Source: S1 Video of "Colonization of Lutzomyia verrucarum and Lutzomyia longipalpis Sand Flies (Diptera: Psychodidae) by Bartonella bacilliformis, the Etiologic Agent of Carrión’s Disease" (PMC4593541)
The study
The authors feed two sand fly species human blood mixed with GFP-labelled B. bacilliformis (low-passage San Pedro strain carrying pJMB-GFP), then dissect flies over 14 days and look for the bacteria by fluorescence microscopy.

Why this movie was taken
It is the earliest time point of the series, 24 h after the infected blood meal, in L. verrucarum. The field is the abdominal midgut, which holds the blood meal inside a peritrophic membrane. The gut was dissected into a drop of PBS, covered with a coverslip and filmed with a colour camera at 1000x. Green should be GFP from the bacteria; the caption does not name the channel, and no other marker is described. Single panel, with no printed clock or scale bar; frame interval and total duration are not stated.

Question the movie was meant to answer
What do the bacteria in the midgut look like 24 h after the blood meal, and do they move or stay still?

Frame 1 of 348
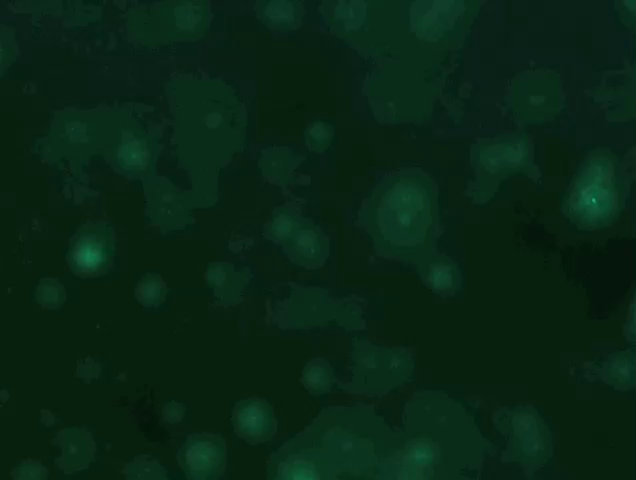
The abdominal midgut of this sand fly is holding a day-old meal of human blood seeded with *Bartonella bacilliformis*, a small Gram-negative rod that swims with a tuft of polar flagella and, in people, invades red cells. In blood-fed sand flies, the gut epithelium secretes a chitin-and-protein peritrophic membrane around the meal and releases proteases into it. Bacteria inside that sac must survive digestion, and later get out of it, if they are to colonise the gut. GFP made from pJMB-GFP marks the bacteria, so the movie can show whether they persist as single cells or clumps and whether they swim, drift or stay put.

At this moment the labelled population appears numerous and scattered through the gut contents rather than gathered into one mass. Dozens of separate glows fill the field, and one holds a sharp, tiny point that is probably a bacterium in focus. Most of the others are broad halos, probably bacteria or small groups above or below the focal plane, so their width is not cell size. Digesting blood or gut tissue could add autofluorescence to the hazier patches. GFP signal suggests that bacteria remain intact but does not prove viability, and a single frame cannot reveal motility.

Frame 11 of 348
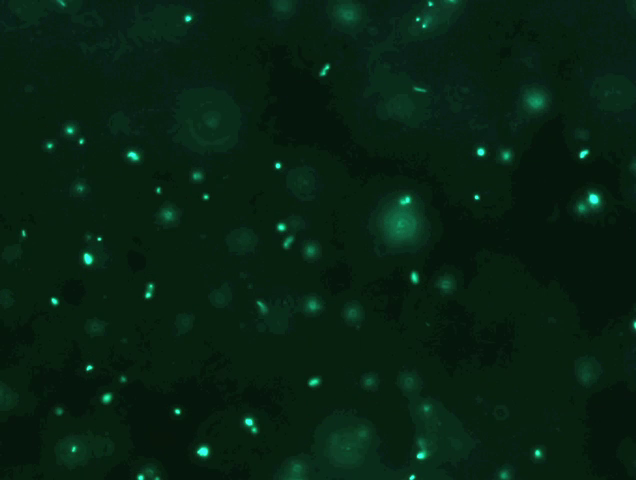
The *Bartonella* population is mixed: most cells hold their places while a few rods travel between them. Bringing the bacteria into focus resolves many earlier halos into compact rods, dots and close pairs, so their sudden brightness does not mean growth or new GFP synthesis. Some dots are probably rods seen end-on, and pairs could be dividing cells or merely neighbours.

In the upper gut contents, one rod advances steadily past neighbours that barely shift, while another turns and reverses course over several body lengths. Bulk flow should carry adjacent cells together, so these separate paths favour swimming, probably driven by polar flagella, though flagella are not visible. Cells that only rock or creep are more likely undergoing Brownian motion. The stationary majority may be tethered to meal debris, membrane or glass, or not swimming. At least some bacteria therefore appear alive and motile after a day in the digesting meal.

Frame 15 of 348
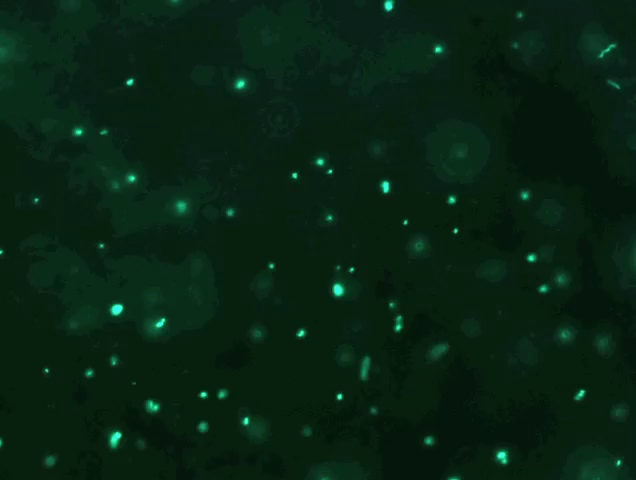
The *Bartonella* population keeps its mixed behaviour through a move of the whole specimen. Nearly all the bacteria streak in parallel and end up displaced by the same distance, and out-of-focus cells and the background haze shift with them. Stage movement explains this better than synchronized swimming, or than flow, which should shear layers at different depths.

Once that shared shift is discounted, most single cells and close pairs keep their spacing, so they travelled little under their own power. An elongated rod or close pair near the upper part of the gut contents does climb several body lengths relative to its neighbours, and another cell lower down leaves its place along an angled path. Both support active swimming. Two smeared rods lower in the contents may also be swimmers, blurred during exposure.

The newly exposed region again holds scattered single cells and small groups, suggesting that the dispersed pattern extends beyond the first field.

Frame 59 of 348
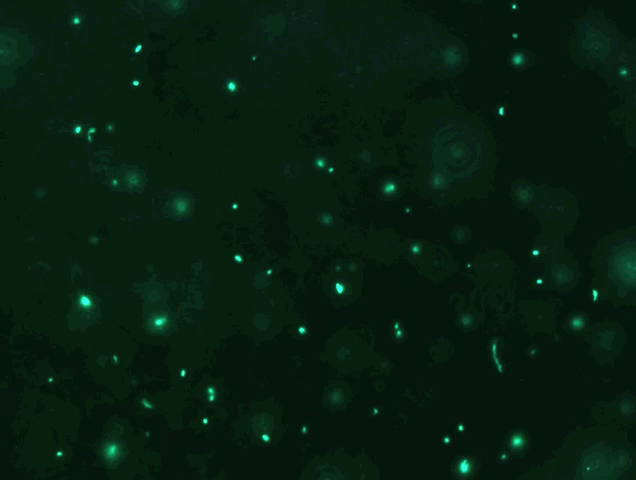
Some *Bartonella* cells swim in long, winding runs while most neighbours hold position, and this time the specimen stays still, so the contrast is easier to trust. An early refocus softens many resting cells into discs, which then sharpen again in the same places.

A rod entering at the upper right makes a tight loop, runs inward, then circles about twice more before moving off. Another near the right edge keeps circling on a path only about two body lengths across. In other bacteria, flagella turning beside a solid surface bend the path into circles (PMC5155295), so these cells are probably swimming against glass, membrane or debris. A brighter rod low in the contents runs, stops for about eight frames, then runs on, so swimming is intermittent. It looks long and wavy only while moving and shrinks to a dot when it stops, so much of a swimmer's apparent length is travel and wobble during the exposure.

A bright cell or small clump in the left of the meal instead creeps steadily outward while the close pair beside it stays put; local drift or weak propulsion could do this. Lower down, two separate bacteria gradually draw together until they look like a pair, probably by jostling. At least this pair did not arise by division, so pairs alone are poor evidence for growth.

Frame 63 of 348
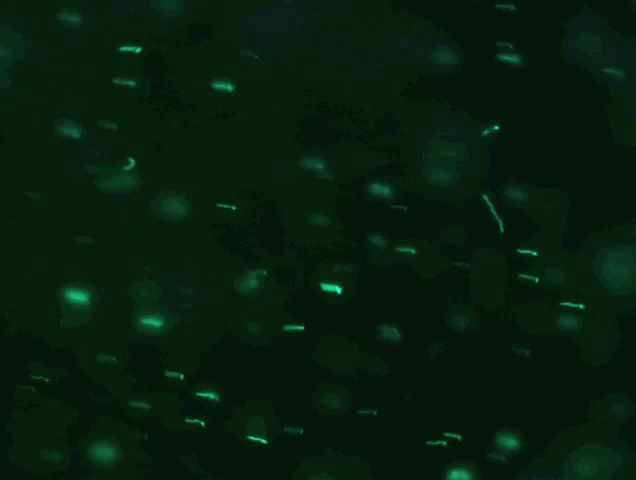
Swimming *Bartonella* cells pause and set off again. The bright rod that had wound through the gut contents stops left of centre for about four frames as a compact dot. It then stretches into a streak and heads obliquely downward on a new course while the small dot beside it stays put, and next turns hazy, probably having dived out of the focal plane. On the right, the cell that had been looping does the same: it leaves its loop, rests as a dot for about three frames, then slides downward. Flagella may have stopped or changed their sense of rotation, or the cells may have stuck briefly and broken free. A still cell therefore need not be dead or non-motile, but both of these were recent swimmers, so they do not show that the long-resting majority can swim.

The swimmer beside the upper left group veers outward, turns downward, then shortens and hooks, probably slowing or reorienting. Farther down on the right, a wavy rod fades as it climbs and a similar one sharpens farther up, likely the same cell crossing depths.

The final parallel streaking of almost every bacterium is another stage move. Swimmers' oblique or curved traces depart from it, so their movement is their own.

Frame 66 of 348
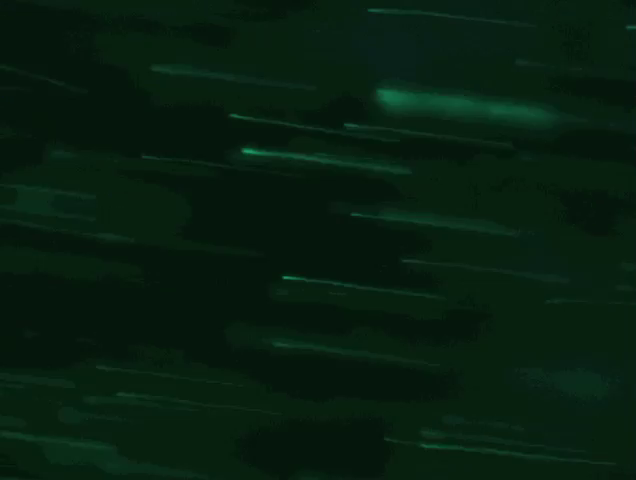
The *Bartonella* population shows little collective change while the stage carries the specimen to a new region: nearly all the bacteria draw parallel traces of similar length, dimmed because their light is spread along the path, not because GFP is lost. The wavy swimmer on the right of the previous region keeps going. Its traces join end to end from frame to frame and stay steeper than its neighbours', so it is still climbing in a nearly straight run as it is carried out at the left edge. The rod above it leaves a shallower trace, consistent with its continuing to slide downward.

The newly arriving gut contents again hold separate bacteria, plus one broad, intense glow that could be a small aggregate or a bright cell out of focus. Resting and swimming cells there cannot be told apart until the stage settles.

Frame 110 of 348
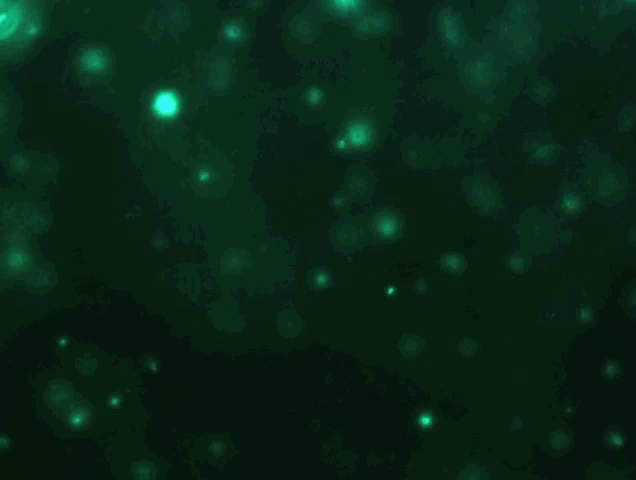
The mixed *Bartonella* population reappears in a further part of the gut contents: when the stage pauses, most cells hold position as dots or close pairs while a few rods swim along continuous paths. One climbs from the lower contents in a long curve and fades among defocused cells; another turns inward, passes beside a resting cell and carries on without sticking to it. Other cells change depth, one fading into haze while another sharpens nearby. In one loose pair low in the contents, the lower cell edges away as its partner stays put, by jostling or weak propulsion.

The broad glow from the last note remains wide and bright, and stationary, while its neighbours are sharp. A single defocused cell should be dimmer, so an aggregate or autofluorescent meal material is more likely.

As the stage travels on, one wavy trace runs longer than its neighbours', probably a swimmer adding its own motion. The latest region is hazier, with many defocused glows, one intense round body and a ring-like structure at the upper left edge, suggesting thicker contents or tissue. No swimmer is evident yet, but one settled view cannot exclude motility.

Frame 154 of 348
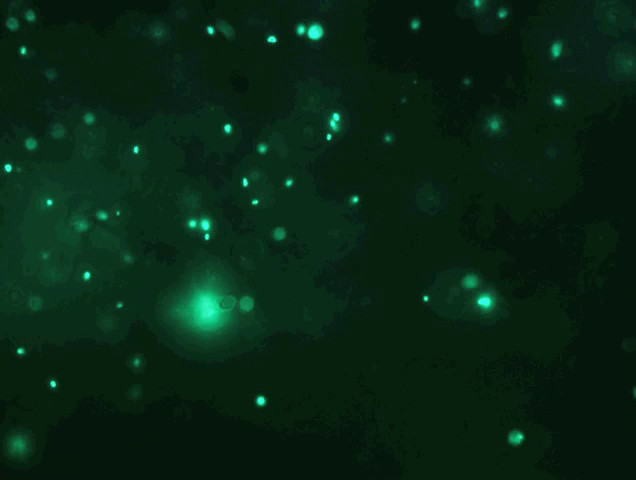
*Bartonella* remains mostly dispersed but unevenly distributed in the gut contents. As the stage carries the specimen on, a region crowded with small, sharp cells gives way to a sparser one, then to the present mixture of singles, pairs and tight groups of three or four. The crowded region also holds a compact cluster that resolves into several bright points, so it is probably a true aggregate of bacteria. Cells may persist unevenly or catch on meal debris, but dissection and coverslip pressure could also have redistributed them.

Motility continues in the crowded region, though only in a small minority. Once the small stage shifts are discounted, one rod enters from the left and curves inward, another climbs on the right and turns outward, and a third bright cell moves down through the lower contents, while nearly all their neighbours keep their places. Different headings at the same time argue against flow and favour flagellar swimming.

The large diffuse glow in the current view dwarfs any single bacterium, so it is probably a deep aggregate or autofluorescent meal or tissue. Beside it lies an oval body with a faint bright outline, possibly a droplet or digestion debris.

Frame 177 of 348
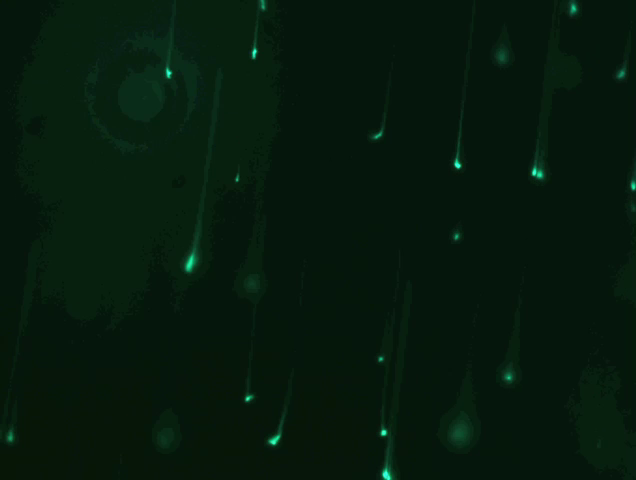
In this sparser part of the gut contents, a larger share of the *Bartonella* cells appears to be moving than in the crowded regions before it. The stage carries the specimen through several regions and then pauses. While the neighbours stay sharp, one cell leaves a thin wavy trace beside a compact dot at the upper right, and another draws an arc at the upper left. Both fit swimming, as only they smear.

A few frames later the wavy cell is gone. The close pair and the defocused glows hold position, but several small cells sit at shifted positions, in differing directions, which argues against bulk flow. The bright bent body has changed outline, probably by turning.

The long parallel tails mark the stage setting off again. Some bend at the foot, as if those cells were already moving or are simply curved. Fewer obstacles or tethers might favour swimming here, but this small sample cannot show that.

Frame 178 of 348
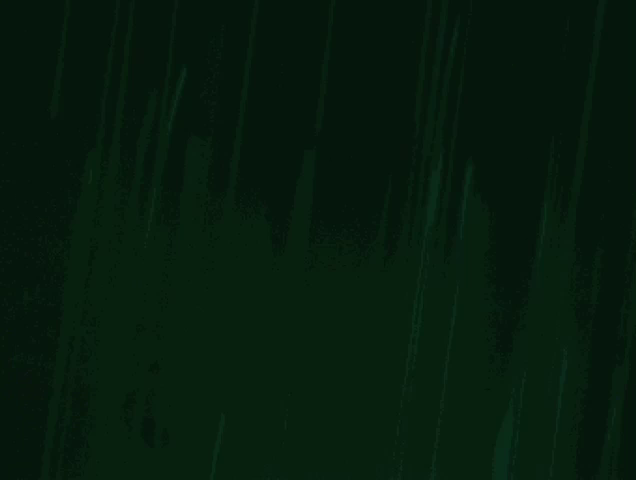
The *Bartonella* population shows no visible change in behaviour here, because the stage is now carrying the gut contents too fast to read it. Sharp cells, defocused cells and the broad haze all smear in nearly the same direction, many across much of the field within one exposure. Swimmers seen earlier covered only a few body lengths between frames, so their own motion would be lost in this shift.

The bacteria have almost faded from view because each cell's light is spread along a long path, which says nothing about GFP loss or cell death. One brighter trace at the upper left tilts slightly, but nearby traces bend in a similar way, so the stage's path explains it better than swimming does. The haze smears along with the cells, so it probably comes from the specimen itself, either deep bacteria or autofluorescent blood meal or tissue.

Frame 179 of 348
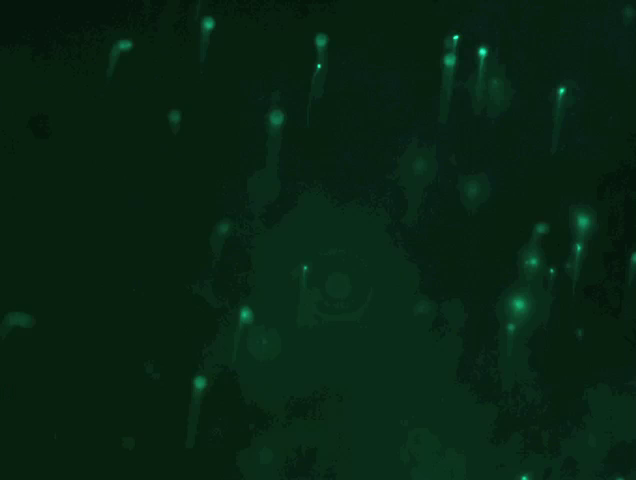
The *Bartonella* cells regain their brightness within one frame as the stage slows, confirming that the preceding dimming came from motion and not from lost GFP. This part of the gut contents holds scattered single cells and a looser group on the right. Sharp points lie among broad discs, so the bacteria occupy several depths, and the discs need not be clumps.

Most cells end in a compact head with a roughly parallel tail, the mark of the stage coming to rest, so they show no clear movement of their own. The hooked traces at the upper left and left edge depart from that pattern. They could be rods lying crosswise or cells swimming as the stage stopped, and one frame cannot decide.

The haze has changed too: what was a wide smear is now a compact glow in the centre with a tail below it. It gathers as the cells do when the stage slows, so it belongs to the specimen, probably deep bacteria or autofluorescent meal or tissue.

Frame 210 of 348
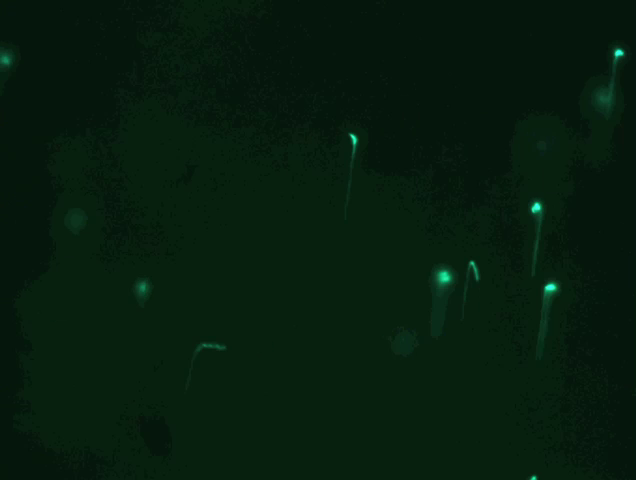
Several *Bartonella* cells swim in each of the sparse regions the stage visits, while others stay put. In a hazy pocket of the gut contents, two bright rods meet, cross and then move off side by side along curved paths without sticking together. They sharpen as they go, so they also change depth, and smaller neighbours travel on other courses.

In the last region, at least four of about ten sharp cells move. One low on the left swims sideways as a wavy rod, one right of centre climbs, and two higher up slide along oblique paths, while a few compact cells scarcely shift. Their different directions argue against flow and favour flagellar swimming, which also makes swimming likelier for the hooks in the last note. As the stage sets off, it adds a thin parallel tail to one end of each cell's bright segment, so the tails are not the cells' own movement. Just before, during the sideways stage move, one trace curved among straight ones, probably another swimmer.

The broad haze slid away with the specimen, as expected of deep bacteria or autofluorescent meal or tissue. Motile cells therefore persist where bacteria are few.

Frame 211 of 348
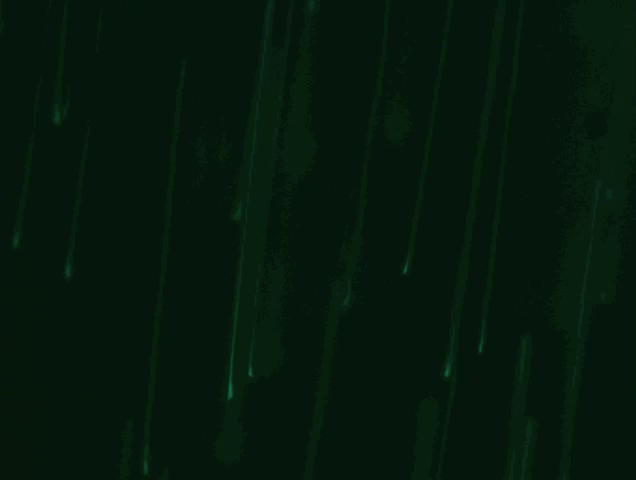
The *Bartonella* population gives no new sign of swimming here, because the stage is again sweeping the gut contents along much faster than any swimmer seen so far. Cells from the sparse region are leaving as faint parallel bands that start slightly farther along the tails they drew before, with most of their spacing kept, so they had hardly moved relative to one another. Newly arriving bacteria end in small brighter heads, probably where the stage slows. One hooked head near the centre could be a swimmer, but it overlaps a departing band.

The cells that had been swimming there are carried off with the resting ones, and their own few body lengths of travel are lost in the much longer stage path. The dimming again reflects spread light, not GFP loss.

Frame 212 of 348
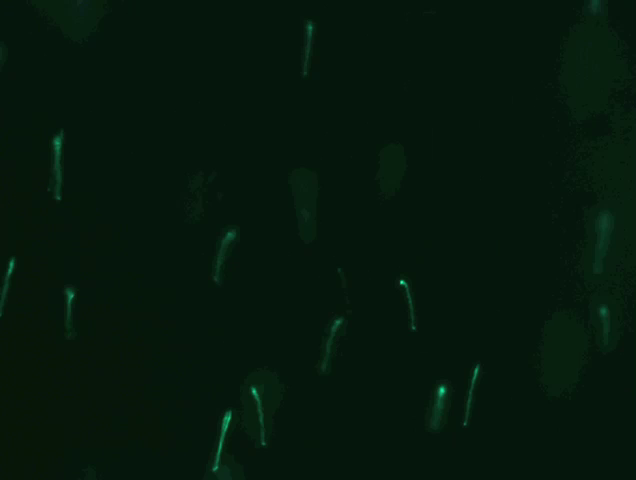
Several *Bartonella* cells now show motion of their own as the stage slows. The bacteria that arrived in the last frame are still here, in much the same arrangement, and most draw short traces of similar length that record the remaining stage shift. Yet the traces slant differently. The thin, bright cell right of the centre and another low in the contents angle the opposite way from close, equally sharp neighbours, and a faint third cell near the centre does the same. Stage movement should tilt them all alike, so swimming is likely. Those three lean the same way, however, so loose cells carried by local fluid past tethered ones remain possible.

The hooked head near the centre follows roughly its neighbours' path, so it gains little support as a swimmer. Brightness has returned because each cell's light is spread over a shorter path, again without implying any change in GFP.

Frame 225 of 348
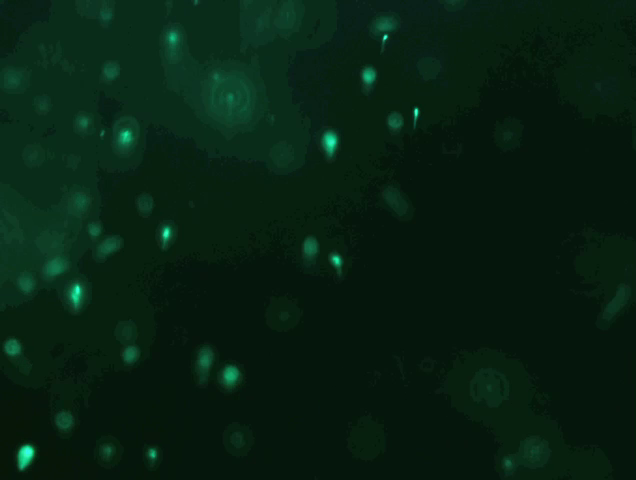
Many of the sharp *Bartonella* cells in these two regions at the edge of the haze are swimming, a larger share than in the crowded gut contents seen earlier. During each pause, roughly half of the 15 to 20 sharp cells change place from one frame to the next, taking short curved paths in different directions between neighbours that stay fixed. An elongated, out-of-focus cell on the right swings through a wide arc. It moves inward and down, then turns back upward, its long axis swinging round as it turns. The mixed directions and the fixed cells nearby fit flagellar swimming better than flow.

Elsewhere, soft discs sharpen in place as nearby points soften, so a change of focus explains this better than many cells swimming in depth. The short parallel tails again reflect the stage.

Bacteria are more numerous beside the haze than in the darker area, probably because digesting meal or tissue holds them, although the dissection could also have placed them there.

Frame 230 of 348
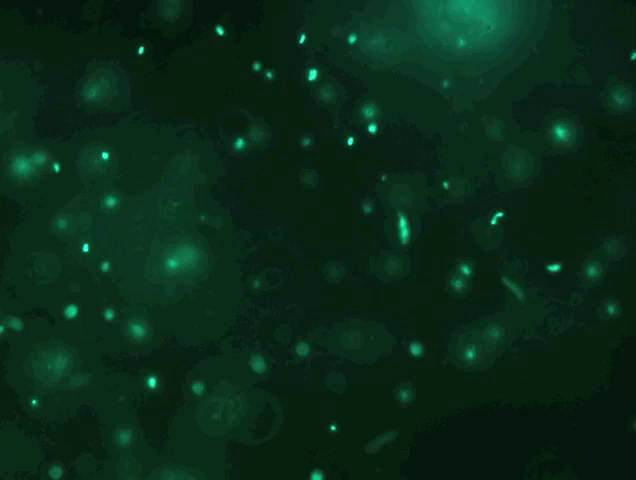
Several *Bartonella* cells swim along separate paths through a fresh, well-populated part of the gut contents, while most neighbours stay put. As the stage carries the specimen downward, most bacteria keep their spacing. The large bright rod near the centre outruns them by several body lengths, leaving a longer, wavier trace. A dimmer, slightly defocused rod beside it travels outward and down, its trace slanting against the others, while a bright cell farther right drifts inward. Such diverging courses in cells so close together argue against local flow, which remained possible for the earlier cells that leaned one way, and favour flagellar swimming.

Between the last two, a bright cell kept pace with its neighbours, then ends displaced and curved into a hook. It has probably just started swimming, or broken free.

Motile cells are thus also found where bacteria are plentiful, so crowding does not exclude swimming. Still, about a tenth to a quarter of the sharp cells shifted between frames in the earlier crowded views, against about half or more in the sparse ones, so the guess that sparse areas favour swimming stands.

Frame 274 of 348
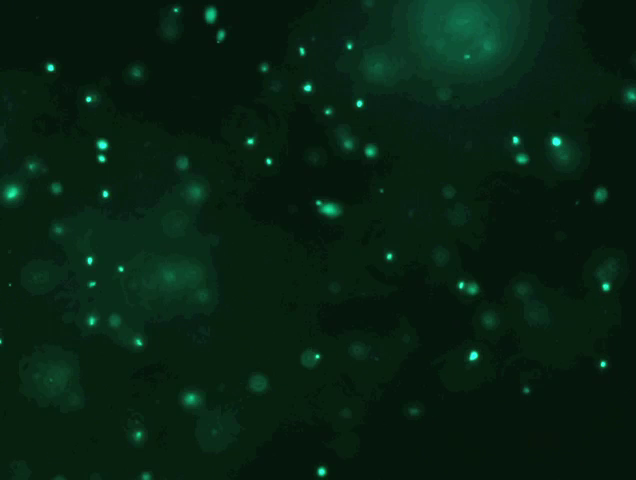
Most *Bartonella* cells remain where they were while the large bright swimmer from the last note roams among them, and it can be followed in every frame. It curves downward and inward, climbs, pauses for about three frames, climbs again, turns outward past several resting cells, and swings down and back before rising once more. These turns beside cells that hardly shift fit flagellar swimming better than flow. It stretches to about the length of each step while moving and rounds up when it pauses. Its lobed, wavy outline is therefore more probably body wobble during the exposure than a dividing pair.

The hooked cell does not swim far: it curls through a short arc, about two body lengths across, and comes to rest near where it began. One of the dim rods travels downward in a long curve.

Midway, a refocus exposes other bacteria at a different depth; later nearly all blur, then resharpen in the same arrangement. Stationary cells therefore occupy several layers, and their GFP was not lost. Their fixed spacing suggests tethering or confinement, perhaps in meal debris.

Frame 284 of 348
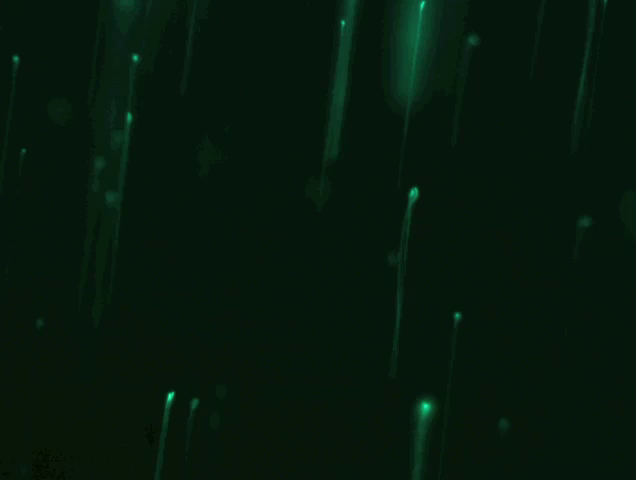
Swimming *Bartonella* turn up in both the crowded gut contents and the next, much sparser region. Before the stage leaves, the large bright body pulls outward from a small dot that stays behind. Its outline again lengthens while it travels, so its two-lobed look does not show that it is dividing. At the upper right, two close cells part in different directions while the brighter neighbour beside them holds still, and the partner in a lower pair climbs and sharpens. Diverging paths so close together argue against flow, though jostling could explain the smaller shifts.

In the sparse region, two bright round bodies scarcely move, yet rods in the upper left group separate up and down. Curved, defocused cells at the upper right and right edge travel in opposite directions, and a hazy disc moves sideways as it brightens, probably by changing depth. About a third of the sharp cells shift between frames, so several are probably swimming by flagella. Dispersal may reflect this motility, but dissection could also have spread them. The final parallel tails mark the stage setting off again.

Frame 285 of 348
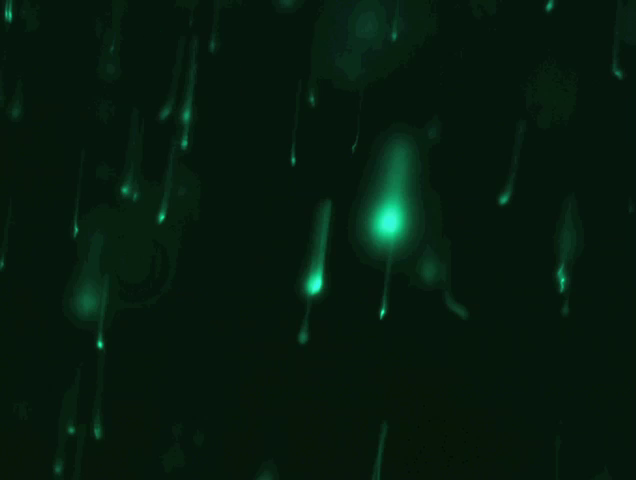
The *Bartonella* cells arriving with this part of the gut contents mostly show no travel of their own, since the stage explains nearly all of what changed. The two broad bright bodies and the thin traces beside them were already entering in the last frame. They continue along the same lines with nearly the same spacing and now end in compact heads as the stage slows. Their sudden brightness is light gathering in one place, not new GFP. The largest is much brighter and wider than the sharp cells, so it is probably a small aggregate or autofluorescent meal material out of focus.

A few cells break the pattern. At the upper right edge, one trace kicks outward at its end, and below and outward from the largest glow, a hazy curved rod lies across the shared direction without a clear parallel tail. A bright trace farther right zigzags. All three could be swimmers, but a curved body or uneven stopping could look similar, so they need a settled view.

